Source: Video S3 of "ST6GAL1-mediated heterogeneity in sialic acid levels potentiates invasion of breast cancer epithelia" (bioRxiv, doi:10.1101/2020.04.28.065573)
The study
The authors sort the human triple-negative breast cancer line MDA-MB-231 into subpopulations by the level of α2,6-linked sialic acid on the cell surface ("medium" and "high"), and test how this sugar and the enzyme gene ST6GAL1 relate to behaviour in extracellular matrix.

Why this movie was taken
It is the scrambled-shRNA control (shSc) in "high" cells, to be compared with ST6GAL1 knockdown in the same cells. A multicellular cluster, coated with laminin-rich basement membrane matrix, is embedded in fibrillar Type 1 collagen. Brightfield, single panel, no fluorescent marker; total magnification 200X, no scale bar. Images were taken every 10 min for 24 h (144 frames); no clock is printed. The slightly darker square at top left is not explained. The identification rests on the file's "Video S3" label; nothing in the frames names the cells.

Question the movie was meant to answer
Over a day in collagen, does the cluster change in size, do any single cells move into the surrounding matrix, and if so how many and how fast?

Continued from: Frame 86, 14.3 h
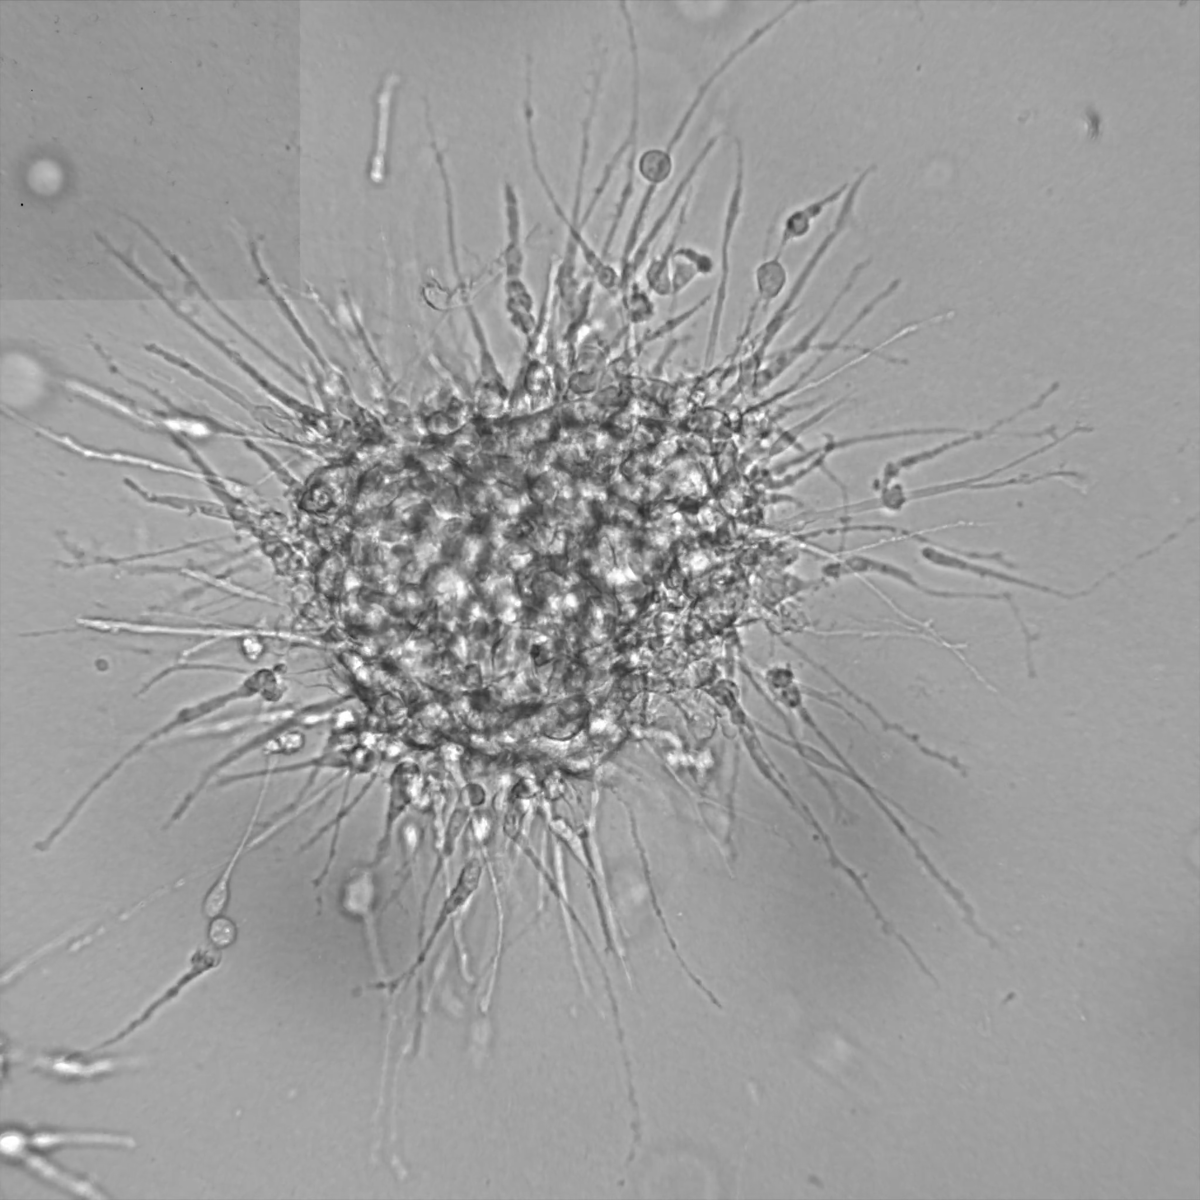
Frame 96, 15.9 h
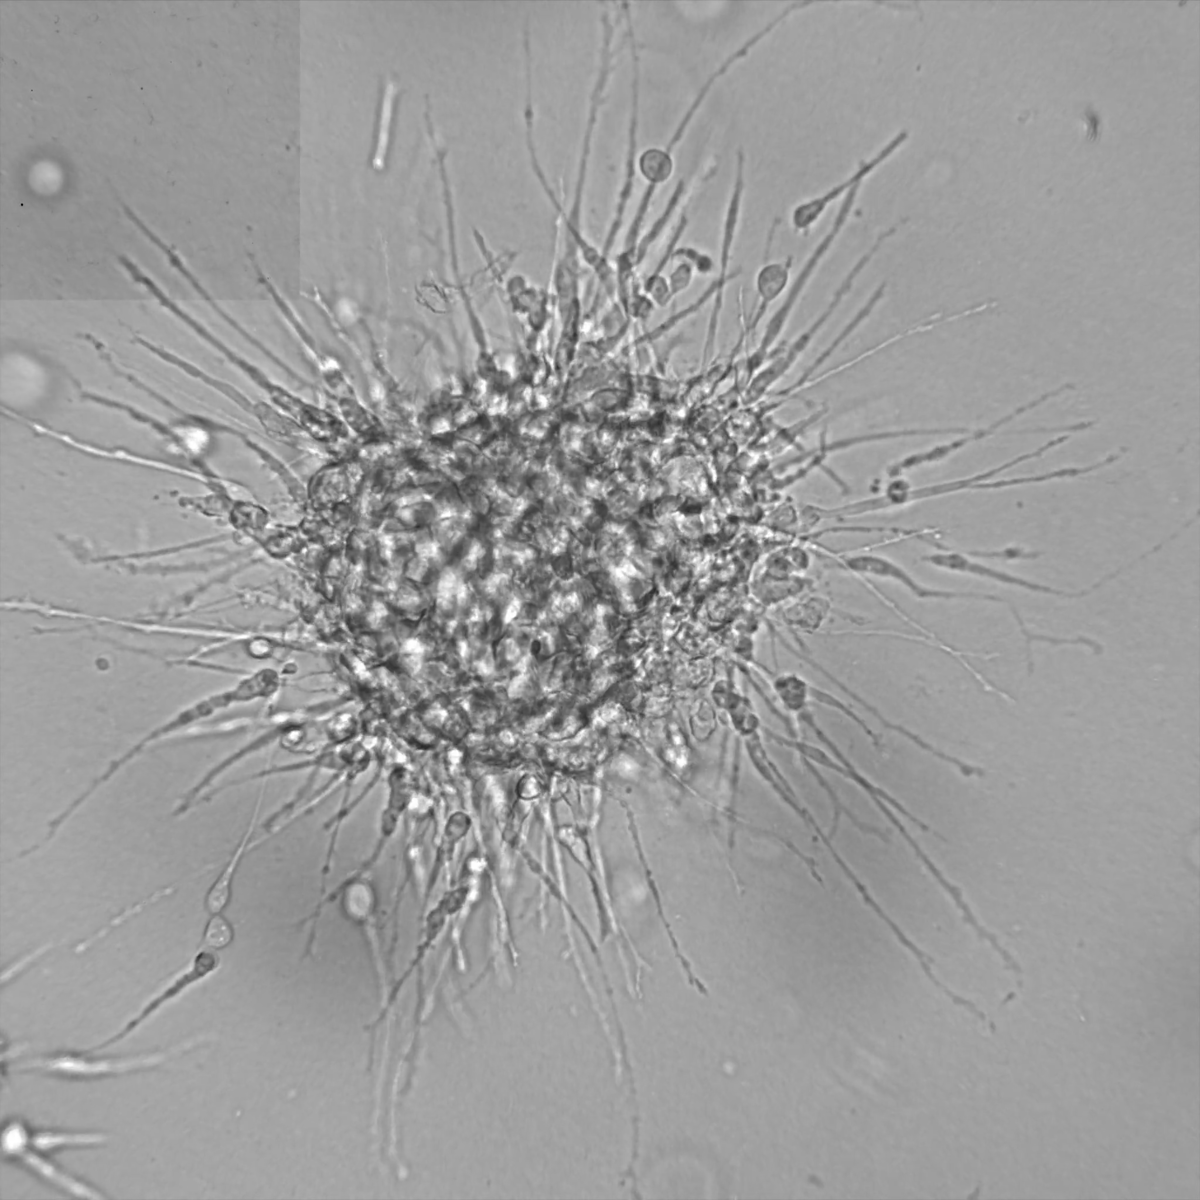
Invasion now mixes renewed polarization with pauses, so escape is not a steady outward march. The outer of the two upper right bodies became a smooth teardrop, briefly forked at its front, then committed to one straight process about three cell diameters long, while its rear barely advanced. Its partner stayed put and the joining strand is no longer evident. This supports my reading of division, with one daughter rebuilding an actin-driven front before pulling its body forward.

Two leaders did the reverse after about 15.1 h: the cell that had moved clear of the upper border lost its long front and now appears as compact, rounded bodies close together, and the bright left cell drew in its process and rounded. Adhesion release or mitotic rounding could explain either; no chromosomes are resolved. The spindle far beyond the upper left margin kept its rod shape and barely moved.

Elsewhere, a left process reached the field's edge, lower right tips gained one to two diameters, and spindles on the right and lower margins advanced by up to one. More bodies bulge from the left and right margins, but cluster width barely changed.

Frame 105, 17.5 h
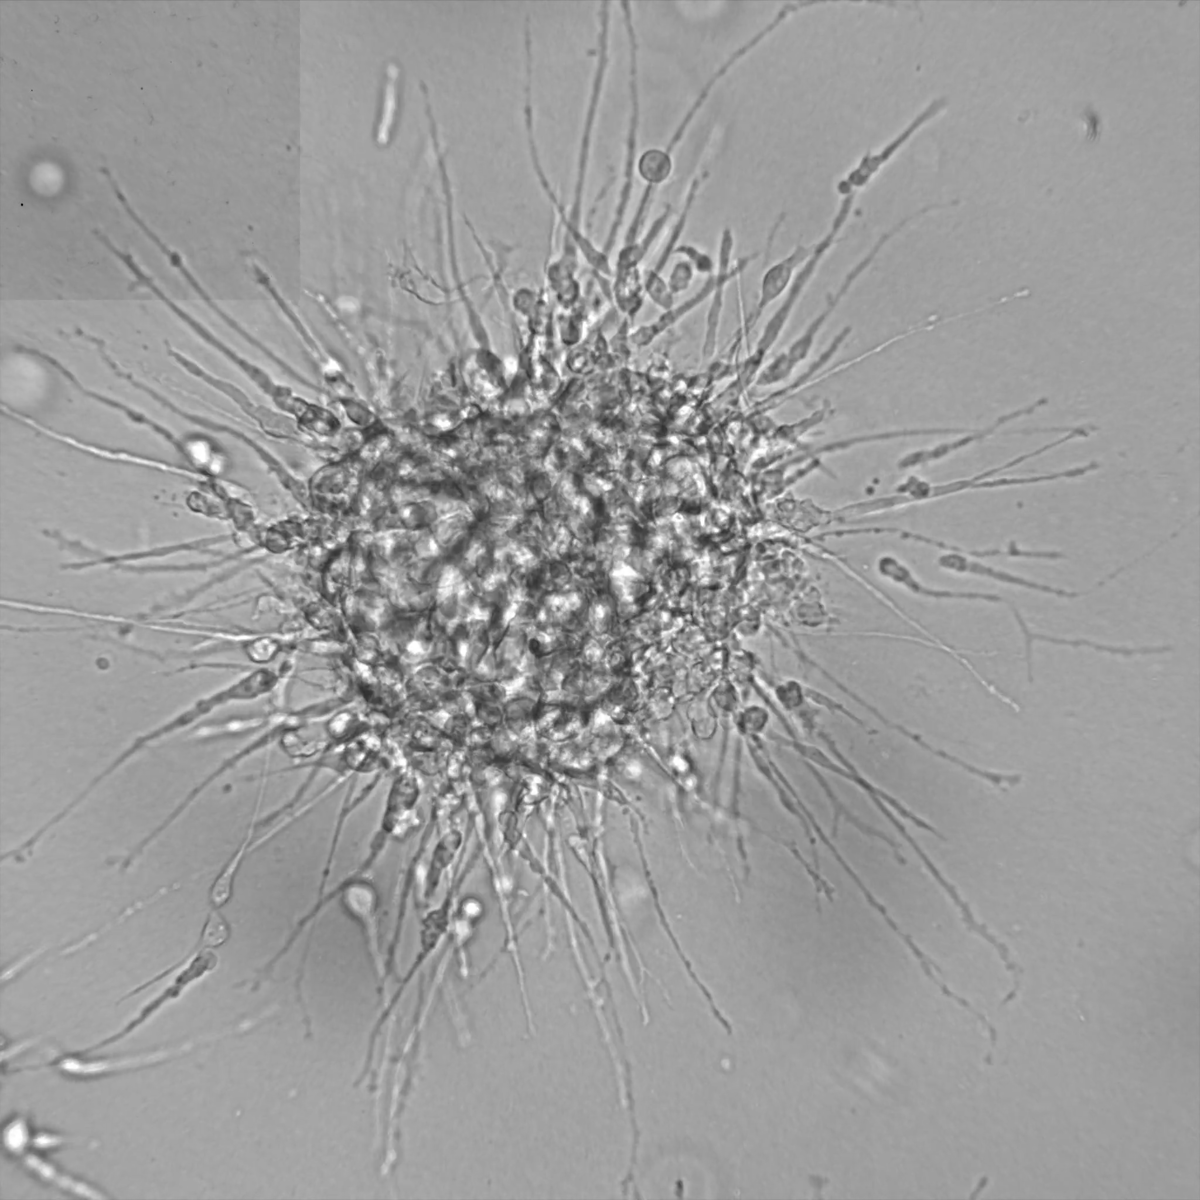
Invasion is now visibly front-first, then body: the outer of the two upper right cells, which had been rebuilding its front, moved about two diameters outward as a unit in 1.6 h, its front forking briefly and then settling on one straight process. Actomyosin probably pulls the rear along once front adhesions hold. Its partner changed from round to a spindle stretched along the old track without advancing, which further supports division followed by respreading, though chromosomes remain unresolved.

On the right, the leader I had treated as one upper spindle came apart after about 16.8 h: a thin, beaded cell pulled free of a smooth round body, which stayed behind. Either two overlapping cells separated or one divided, with the thin part crawling off; shedding of a fragment is less likely while it still extends a front. Another right-hand spindle extended its front by about two diameters while its rear gained roughly one. A bright lower body moved outward by around one and a half diameters.

The rounded left cell now shows two lobes, so it may have divided, although blebbing is possible. On the lower right margin, smooth bodies became grape-like, perhaps through blebbing or death. Cluster width barely changed.

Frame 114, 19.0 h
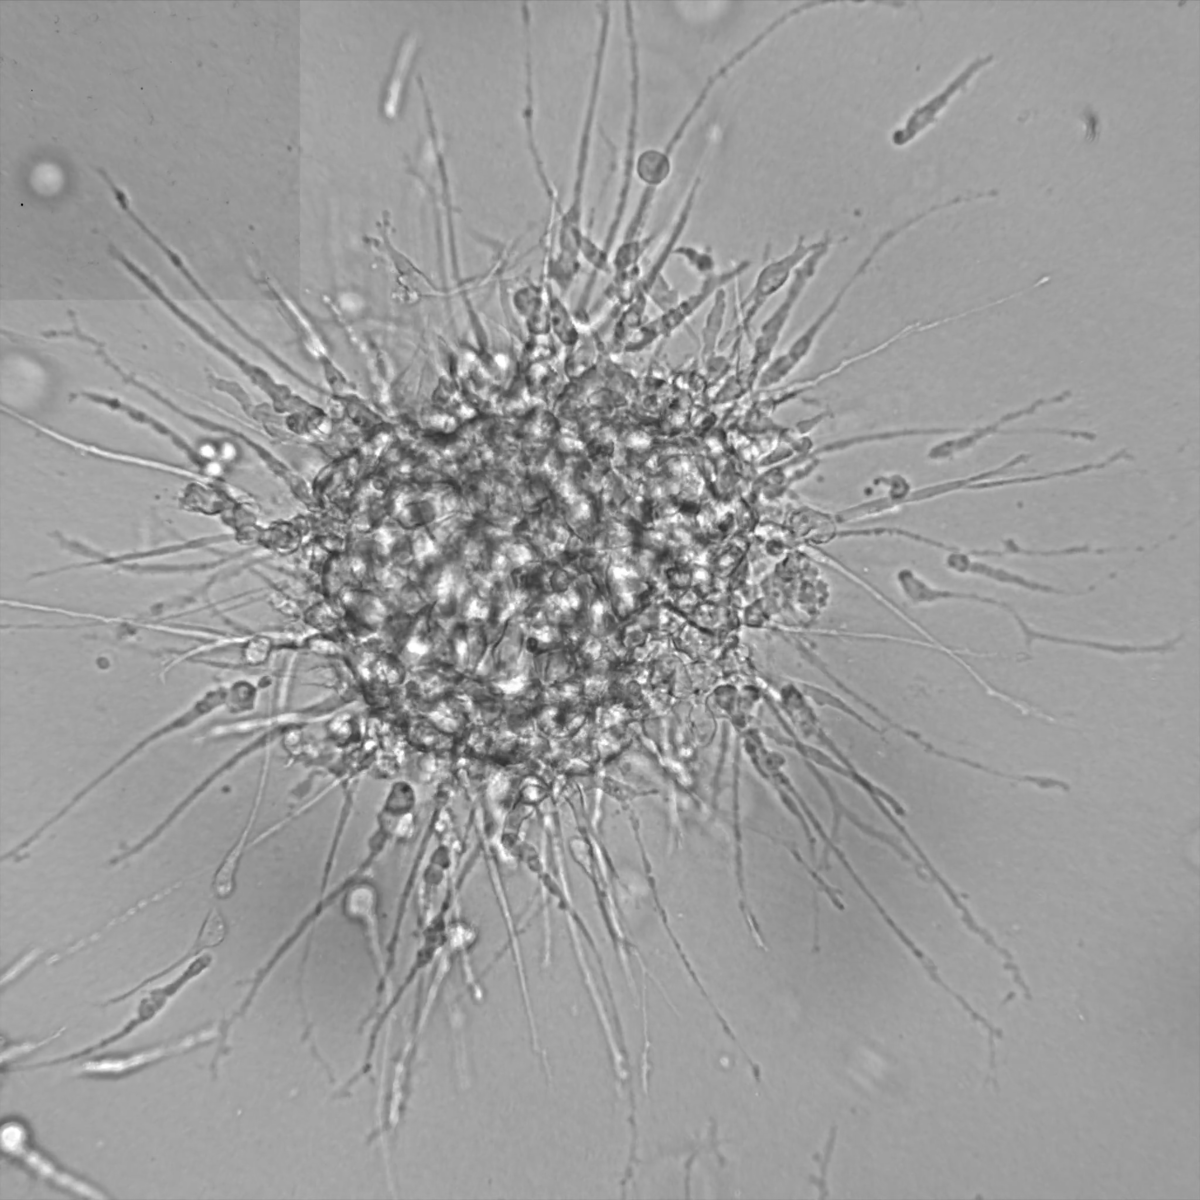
The system now has a free-running invader: the outer upper right cell crawled on alone, its rear gaining about two and a half diameters in 1.5 h, mostly after 18 h, and its front about two. Front and rear are moving almost in step, as expected when actomyosin retraction keeps pace with actin-driven extension. The thick process that had followed it pulled back about two diameters; it belongs to another cell rooted at the cluster border, whose process lies alongside the stationary partner and crosses its thin front.

The right-hand spindles instead advanced their rears by up to one diameter while their fronts held or gained slightly, and the round body left behind there retreated and curled up. In the isolated group, now clearly three cells, the lower spindle slid the bulge that probably holds its nucleus about two diameters away from the cluster while its tail stayed put. The formerly round middle cell is pear-shaped with a thin process on the same side, and the upper cell edged toward the cluster.

The rounded left cell now shows at least three lobes, which weakens my suggestion of simple division and favours blebbing or apoptotic fragmentation. Several lower and lower right tips lengthened, one left tip withdrew, and cluster width stayed the same.

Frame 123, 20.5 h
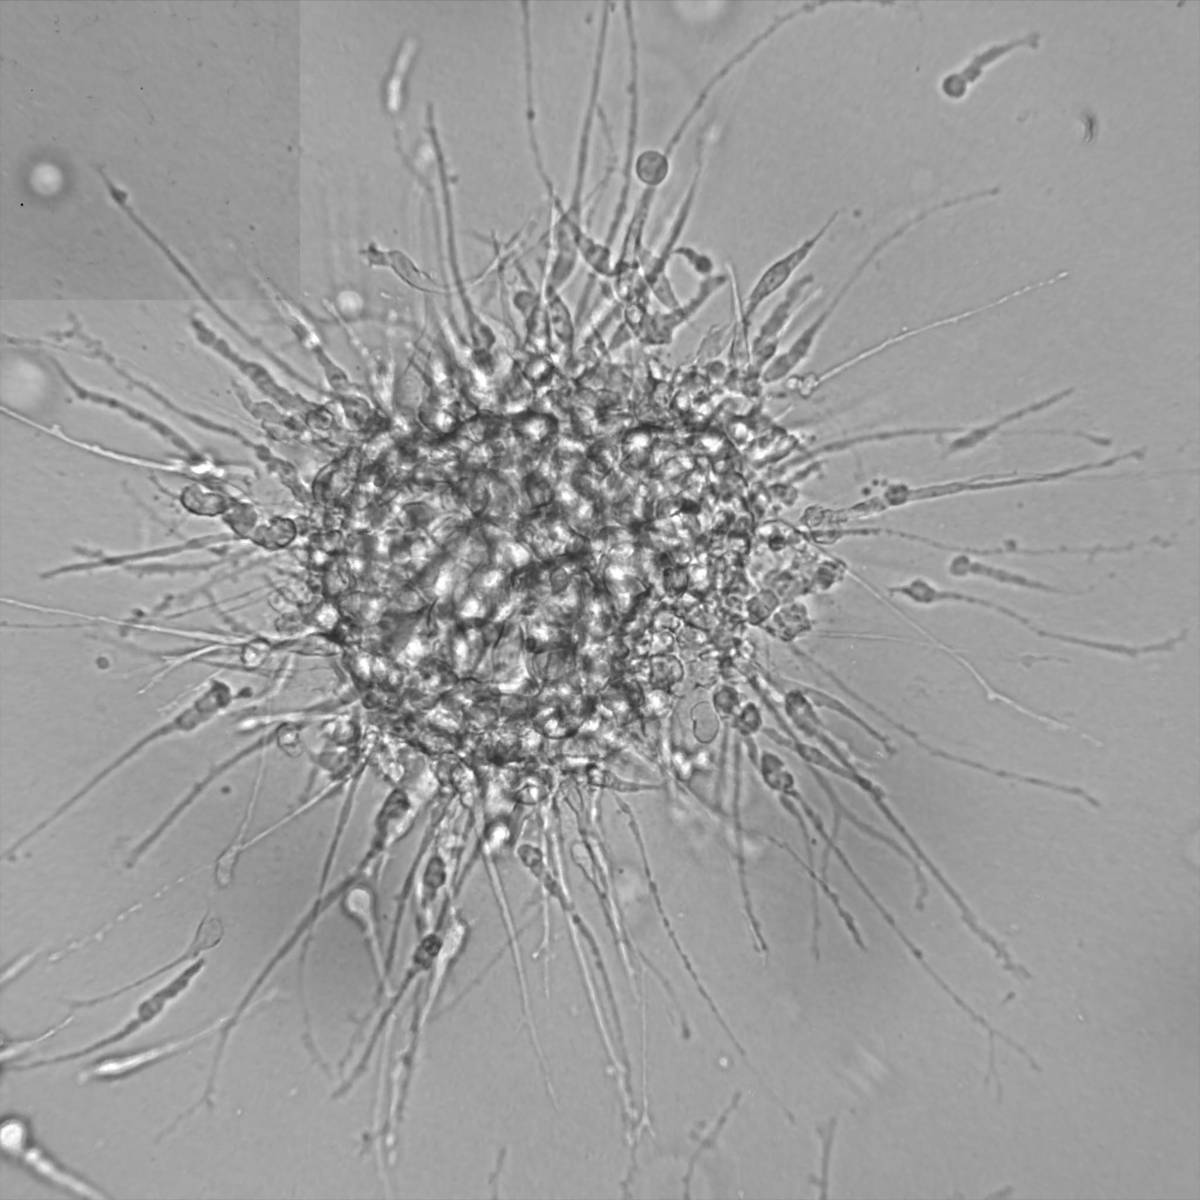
The free-running upper right invader is now in a contraction-led phase: its rear gained about two and a half diameters in 1.5 h while its front gained only one and a half, so the cell shortened and its rear became a round bulb behind a narrow neck. Actomyosin is probably pulling the rear, and perhaps the nucleus, toward a front that still grips collagen.

Other cells recovered from pauses. The curled body on the right straightened in line with a long process, and a ragged cell above the upper left margin became a smooth spindle. The multi-lobed left cell flattened back along its track, so I no longer favour apoptotic fragmentation; transient blebbing or division followed by respreading fits better.

Several lower and lower right tips advanced one to two diameters, whereas an upper left process withdrew by over three, probably as its adhesions released. Right-hand spindle rears crept about half a diameter. The lower right margin remains knobbly, and cluster width is unchanged.

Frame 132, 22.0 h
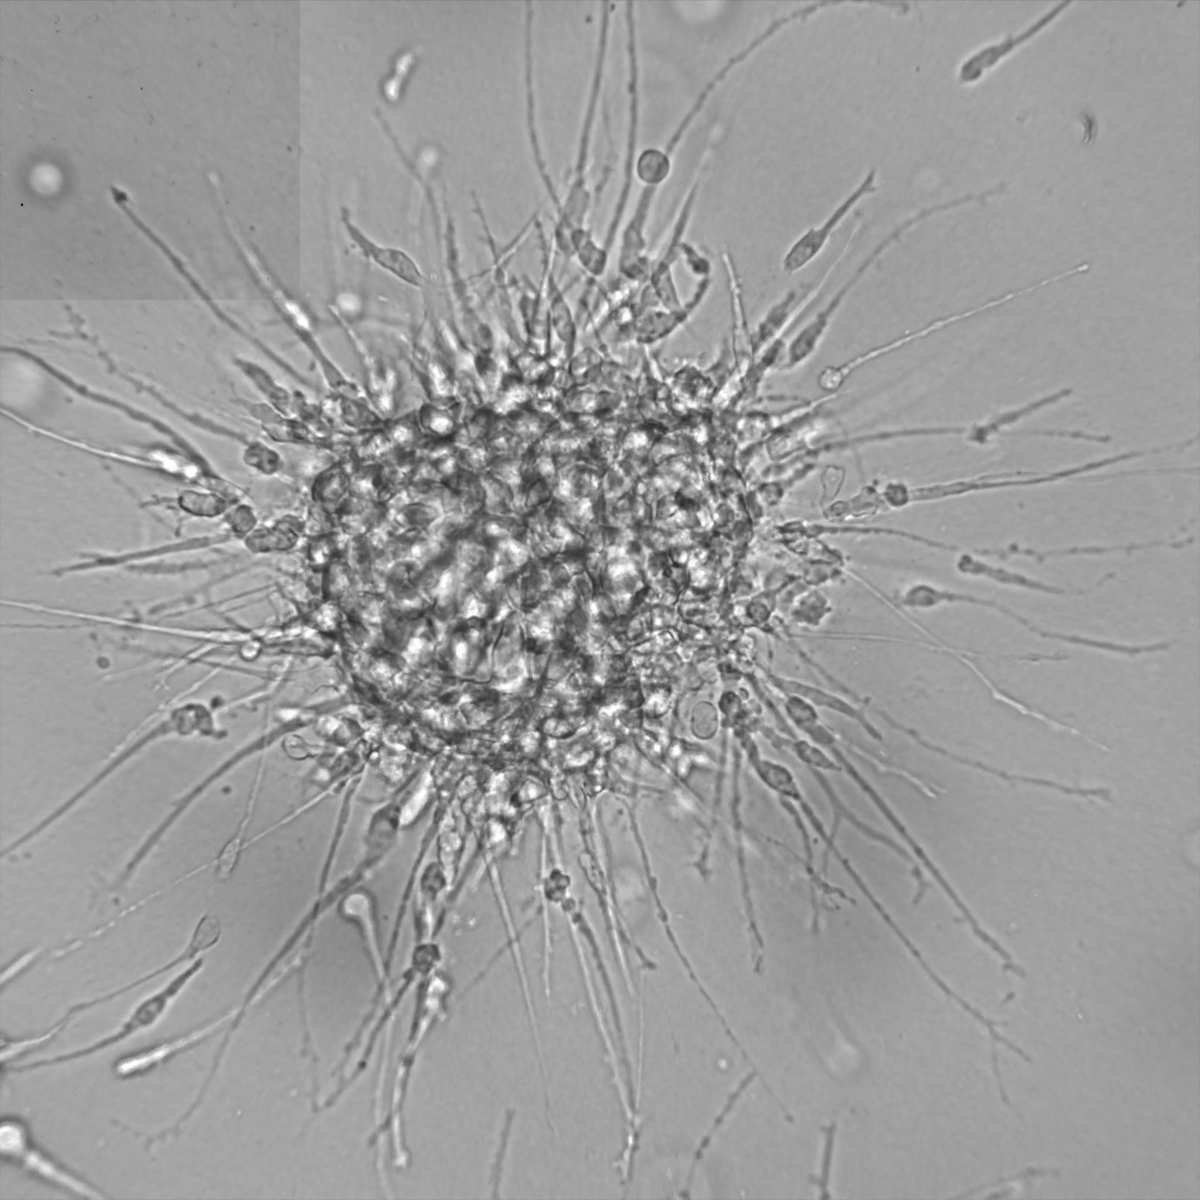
Invaders are cycling between reaching and pulling, out of step with one another. The free-running upper right cell has switched back to extension: its front advanced more than one and a half diameters and left the field while its rear gained less than one, as if rear contraction were waiting for new adhesions. The next cell on that track, probably its sister, is now clear of the cluster with a rounded rear about one diameter farther out, so it seems to have resumed migration too. Below it, a cell with a long, thin, bright process pulled its rounded body out of the border, and a thin cell moved front and rear together by nearly one diameter.

The small spindle just above the upper left margin regrew a front, whereas a neighbouring process withdrew by over two diameters. The spindle farthest out on that side collapsed into two rounded bodies end to end, as in division or contraction with blebbing. Bodies at the lower left and lower margins moved about one diameter outward but became lobed, probably blebbing under contraction. A bright cell in the lower left gel shifted toward the cluster, so not all movement is outward.

Other right-hand spindle bodies mostly held, and cluster width is unchanged.

